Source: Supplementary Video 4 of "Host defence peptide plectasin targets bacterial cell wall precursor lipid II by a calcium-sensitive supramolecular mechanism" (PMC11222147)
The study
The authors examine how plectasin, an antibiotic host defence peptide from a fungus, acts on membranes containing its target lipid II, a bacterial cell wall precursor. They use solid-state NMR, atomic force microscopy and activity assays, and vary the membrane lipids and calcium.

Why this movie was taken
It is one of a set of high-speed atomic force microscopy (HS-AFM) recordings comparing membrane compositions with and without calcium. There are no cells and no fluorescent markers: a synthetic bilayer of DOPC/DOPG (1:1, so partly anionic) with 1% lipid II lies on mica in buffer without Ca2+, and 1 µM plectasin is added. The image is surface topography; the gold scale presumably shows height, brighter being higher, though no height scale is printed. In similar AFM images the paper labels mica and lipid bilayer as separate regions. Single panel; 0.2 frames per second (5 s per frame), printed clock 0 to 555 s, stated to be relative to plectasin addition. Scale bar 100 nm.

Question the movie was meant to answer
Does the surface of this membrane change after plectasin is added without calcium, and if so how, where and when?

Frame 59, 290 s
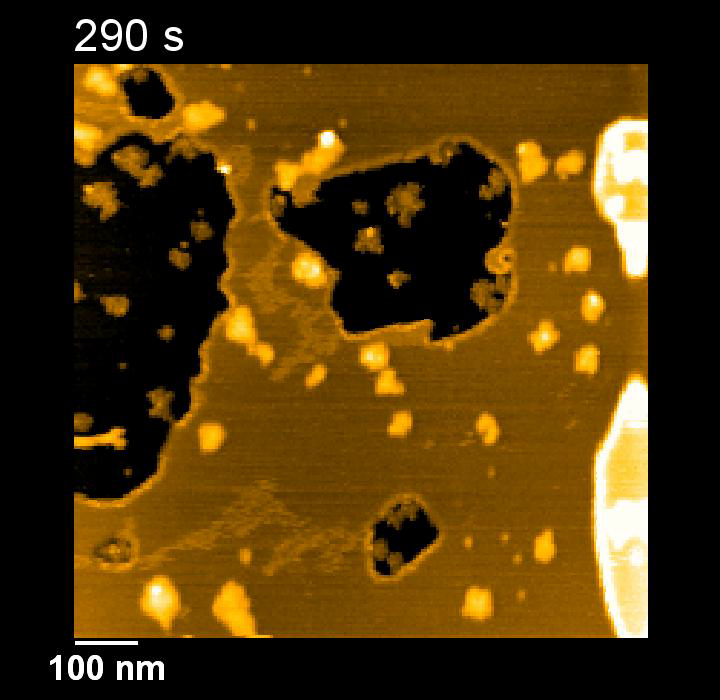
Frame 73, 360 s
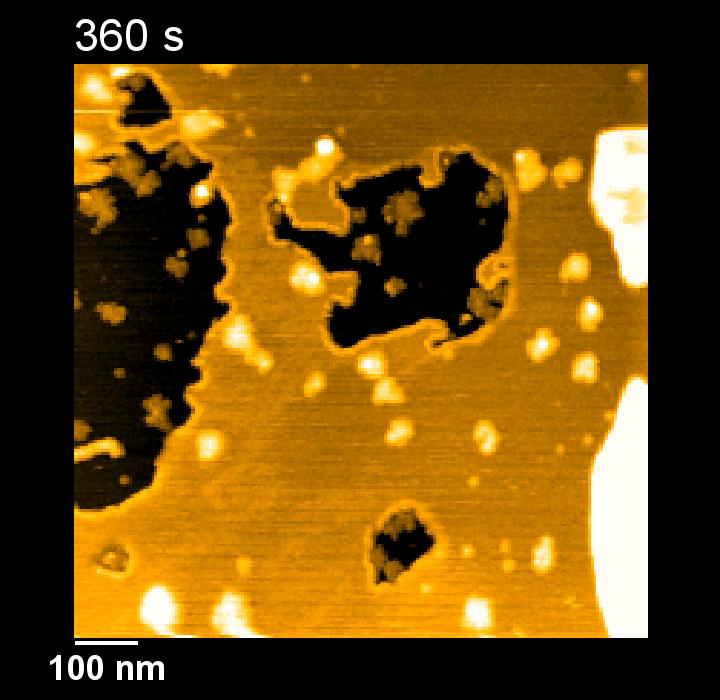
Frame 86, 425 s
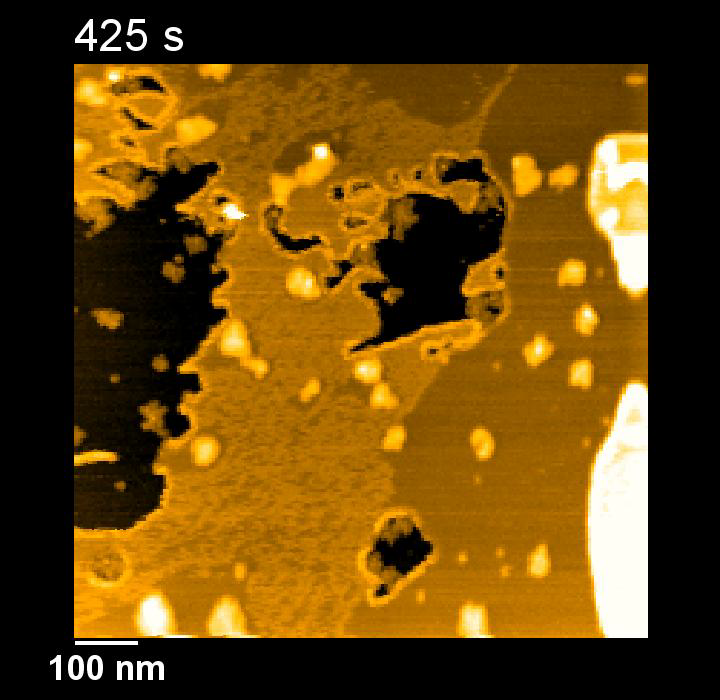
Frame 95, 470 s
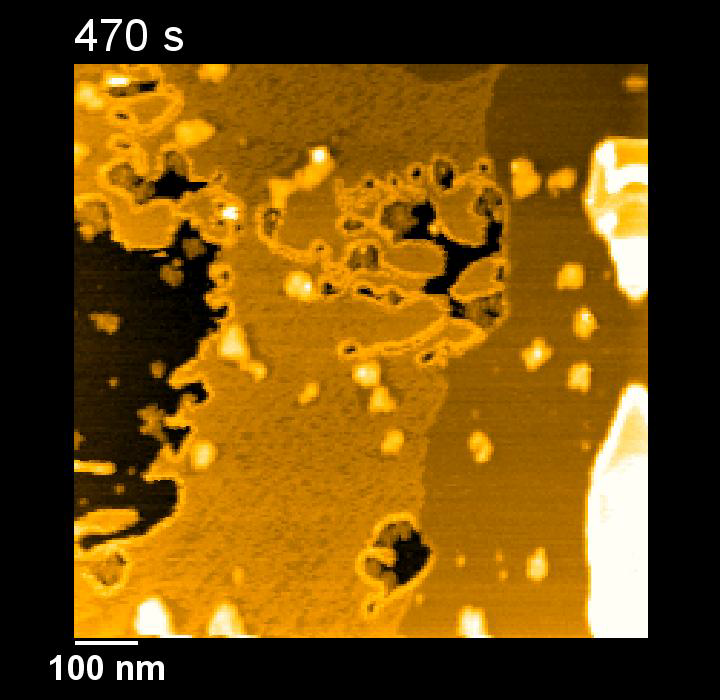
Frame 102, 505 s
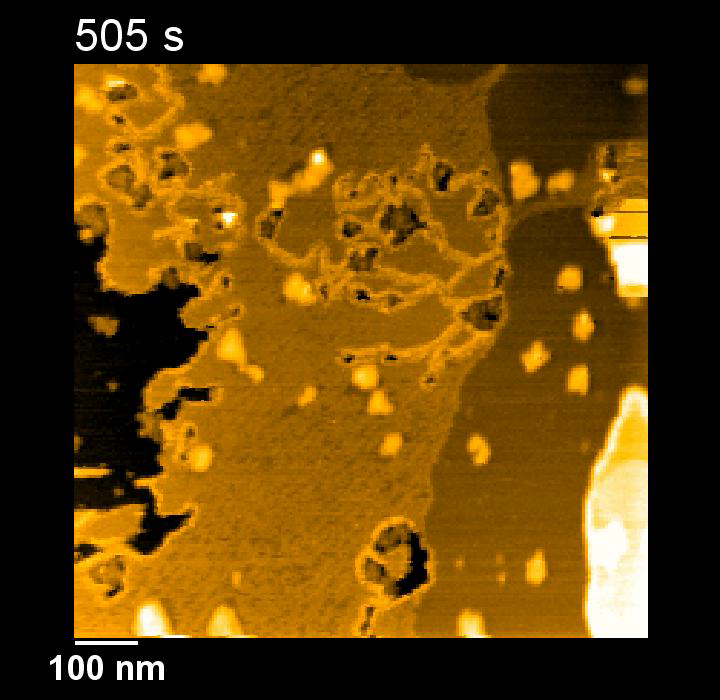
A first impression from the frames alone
Minutes of restless clusters give way to a dense raised phase with a sharp growth front. Frames: faint raised patches move and reshape without clear gain until about 235 s. They then spread as meshes, and by about 410-425 s form a broad raised domain with a distinct boundary to smooth low bilayer. The front moves at about 2 nm/s, later about 1 nm/s. Inference: a lag, loose precursors and then a sharp two-phase boundary look like nucleation and growth or condensation of a two-dimensional plectasin-lipid II phase, without added calcium. The gradual change from mobile mesh to compact domain suggests a two-step route. A gradual rise in peptide at the surface after addition could also set the lag.

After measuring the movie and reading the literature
Antibiotic patches merge into a spreading raised carpet
In one film without calcium, loose, restless raised patches are visible from the first frame, show no net growth for about four minutes, then spread, join and fill in to a continuous raised layer with a sharp edge, a sequence the paper already prints in its own figure.

No film here holds the peptide at a known constant concentration, so the cause of the delay is untested. What follows rests on one film and one front.

Plectasin captures the cell wall precursor lipid II, and this film shows the process on a partly anionic bilayer without calcium. The described sequence is real. Raised mesh-like patches cover a small part of the bilayer for about four minutes, then spread: 5.7% of a fixed area at 240 s, 28% at 345 s, 55% at 420 s, 86% at 495 s, with small dips at 315 and 405 s, while a strip ahead stays at or below about 5%. The mesh fills in from 0.75 to 0.97 of its envelope between 405 and 465 s, but earlier values of 0.61-0.86 show no trend, and internal texture did not clearly fall. The edge moves at 0.4-1.8 nm/s. It slows late in 3 of 4 bands and speeds up in 1 of 4, so uniform slowing is not shown.

The patches are present in the first frame, and the upper one shows no net growth for 150 s. The delay is therefore in net growth, and a nucleation lag is not supported. Peptide was added as a concentrate to a 40 uL chamber. In the calcium film, speckle on bare mica rises as the sheet closes in, while bilayer noise does not rise. In the DOPC film it rises only after edge domains were already present. Arrival of peptide as the cause thus fits 1 of 2 testable films. Cooperative assembly itself is supported by the paper's concentration threshold (with calcium), inactive mutant and controls without lipid II.

The spreading mesh appears in 2 of 2 growth films of this membrane without calcium (main and Video 6), though their independence is unknown. It is absent in the two films of other conditions whose early stage is visible. A calcium- or lipid-dependent route is possible but has one film per comparison.

The paper prints this film in Fig. 4f, calls the calcium-free layer dynamic and heterogeneous, and proposes cooperative oligomerisation. Teixobactin fibrils associating into sheets on lipid II bilayers were reported earlier, and NZ2114 was imaged on the same membrane later. What remains is small: patches at clock 0 and rough front speeds.

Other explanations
(a) Nucleation lag at constant peptide (the reader's inference). For: sharp front and threshold. Against: patches at clock 0 in the main film and edge domains at clock 0 in Video 1; growth onset differs between films (by 15 s in the EDTA film; about 250-285 s in Video 5). Membrane and calcium differ between those films, so this is not a clean comparison. Likelihood 0.1.
(b) Delay set by mixing or delivery. For: in Video 5 mica speckle (99th percentile) rises from 17 gray at 240 s to 25 at 260 s and 47 at 360 s, while bilayer noise does not rise (25, 27, 18), so display rescaling is unlikely; the bare core shrinks from about 363 to 125 nm equivalent radius in 284-332 s, about 5 nm/s from two endpoints. Against: in Video 1 mica texture stays flat until about 400-450 s although edge domains are present at clock 0 and look larger by 200-400 s (by eye). So timing agrees in 1 of 2 testable films, and the main film is not testable (mica clipped). Speckle may be excess peptide. Does not explain the sharp front. Likelihood as main cause of the delay 0.45.
(c) Lipid-only demixing or healing. Against: absent without lipid II. 0.03.
(d) Scan artefact, drift or scaling. Against: survives flattening, control strip low, mesh seen again at 5 frames/s. 0.03. Tip sweeping of loose patches (for example 150-155 s) is not excluded.
(e) True two-step condensation, a loose precursor phase turning into a denser one. Consistent with fill-in after 405 s; not supported by earlier fill values or internal texture. Rising coverage of one fibril type does the same. 0.12.

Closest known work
Nearest: PMC11222147 (source, opened): same film, same sequence, cooperative oligomerisation stated; no kinetics found. PMC9365693 (teixobactin, passages opened): fibrils form within minutes on lipid II bilayers, then associate laterally into sheets, called sequential binding; same loose-to-compact order, but fibrils sink into the membrane. PMC13139365 (NZ2114, passages opened): same membrane by HS-AFM; small dynamic oligomers without Ca2+, plectasin-like carpet with Ca2+. PMC7725780, PMC10328936 and PMC11440642: search abstracts only, not opened; other molecules. Left as new: patches at clock 0 and rough front speeds, from one film.

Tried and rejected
Fixed threshold on row-flattened frames: x-tilt inflated area at 340-375 s; replaced by low-phase fitting. First front finder caught particles and the fixed defect; replaced by a masked one, noisy before 425 s, with one first-window fit (5.8 nm/s) discarded because the edge jumped 100 nm between frames. Video 6 fill was 0.93-0.98 in nearly all samples with no trend, so it does not confirm filling in; only its patch area rose (15,000 to 68,000 px in 100 s, drifting view). Internal texture of the main layer showed no clear fall. Video 5 core size before about 280 s is unreliable, because the threshold splits tilt rather than phase. Avrami or lag fits were not attempted: one field-limited film and unknown peptide concentration over time.

